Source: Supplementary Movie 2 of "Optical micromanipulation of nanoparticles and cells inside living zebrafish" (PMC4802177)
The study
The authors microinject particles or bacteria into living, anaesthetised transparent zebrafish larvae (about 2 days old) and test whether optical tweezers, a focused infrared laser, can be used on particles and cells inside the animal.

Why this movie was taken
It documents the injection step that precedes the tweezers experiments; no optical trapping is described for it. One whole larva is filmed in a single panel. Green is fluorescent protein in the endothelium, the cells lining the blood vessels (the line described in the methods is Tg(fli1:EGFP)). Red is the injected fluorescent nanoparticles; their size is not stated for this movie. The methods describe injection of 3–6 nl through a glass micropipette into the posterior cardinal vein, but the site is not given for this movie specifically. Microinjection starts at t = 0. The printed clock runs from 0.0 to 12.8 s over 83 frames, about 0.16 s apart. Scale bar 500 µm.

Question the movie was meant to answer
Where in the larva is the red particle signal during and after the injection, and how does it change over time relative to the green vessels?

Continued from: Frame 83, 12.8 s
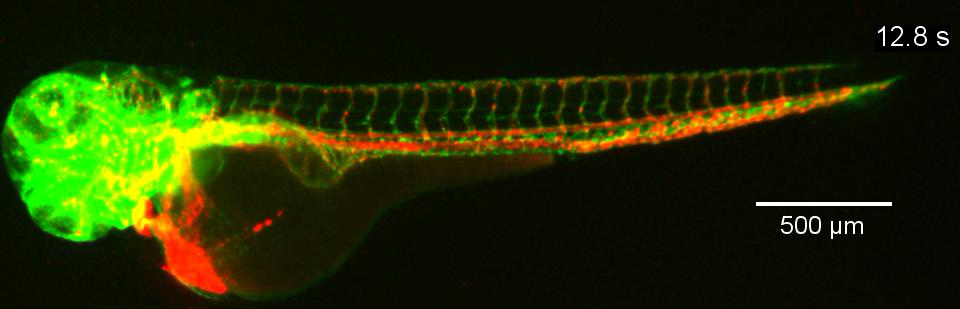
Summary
The larva's closed circulation turned a local injection into whole-body labelling within about 3 s. At 0.0 s particles already filled a pool over the anterior yolk, the heart and the start of its outflow. By 0.2-0.5 s they had crossed the aortic arches into the dorsal aorta and anterior segmental vessels, and the pipette tip had largely emptied. The aortic front slowed from several mm/s to about 0.5 mm/s near the tail tip at 2.0 s. Short loops closed first: by 0.8-0.9 s a segmental vein drained headward into the posterior cardinal vein. The pipette withdrew at about 1.4 s after briefly disturbing the pool, yet the front kept advancing, so the heart probably drove this later flow. Blood turned at the tail tip by 2.5 s, and its slug reached the posterior cardinal vein by about 3.6-3.9 s. Loops of unequal length then blurred the bolus into weaker waves, still arriving at 12.8 s. From about 4 s the caudal plexus steadily gained signal while the vein draining it faded, so part of the dose was probably retained there. The yolk pool shrank only slowly.

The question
The movie answers this largely, most clearly for the trunk and tail. Particles lie over the anterior yolk and in the heart at 0.0 s; fill the aorta, anterior segmental vessels and gut plexus by 1.1 s; occupy tail artery and veins by 2.5 s; and at 7.3 and 12.8 s remain in the aorta, posterior cardinal vein and, increasingly, the caudal plexus. There they largely follow endothelial GFP, without obvious widespread leakage. GFP is saturated in the head, so overlap cannot be judged there, but the particle signal itself traces aortic arches, cranial vessels and, later, vessels around the eye. The pool's compartment is partly resolved: its continuity with the heart shows a venous connection, but leakage over the yolk may add to it. The apparent entry over the yolk fits injection into the common cardinal vein (duct of Cuvier), a route used in other zebrafish nanoparticle work [PMC9665412], but injection onset is not captured and the exact site is not established.

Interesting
1. Compact particle spots arrest. One descended a segmental vessel and nearly stopped from about 8.0 s; another slowed in the rear caudal vein from about 0.2 to 0.03 mm/s at 6.4 s. They could be lodged clumps or particles held on endothelium or blood cells. Arrest is fairly certain, the cause is not. High-speed confocal imaging with labelled red cells, comparing dispersed and pre-clumped particles, would test this.

2. The caudal plexus gains about 45% in displayed signal between 3.9 and 12.8 s, much of it at fixed patches, while the caudal artery rises only slightly and the posterior cardinal vein falls by about a quarter from its 4.7 s peak. Recirculation alone does not predict this, so retention is the better reading, with moderate confidence; slow side channels are the main alternative. In other zebrafish work, macrophages and scavenger endothelium of the caudal vein clear nanoparticles, and endothelial uptake of one type depends on Stabilin-2 [PMC9665412]. Whether either acts within seconds here is unknown. Imaging for minutes with a co-injected inert tracer, and in stabilin-2 mutants, would separate them.

3. Most of the pool persists. It swelled at 1.2 s, fell back to its previous size as the pipette left at 1.4 s, then shrank by only about a tenth to a fifth by 12.8 s. It may be leaked or stagnant, making the circulating dose smaller than that injected. Persistence is certain, location uncertain. Optical sections with endothelial GFP and a co-injected plasma tracer would locate it.

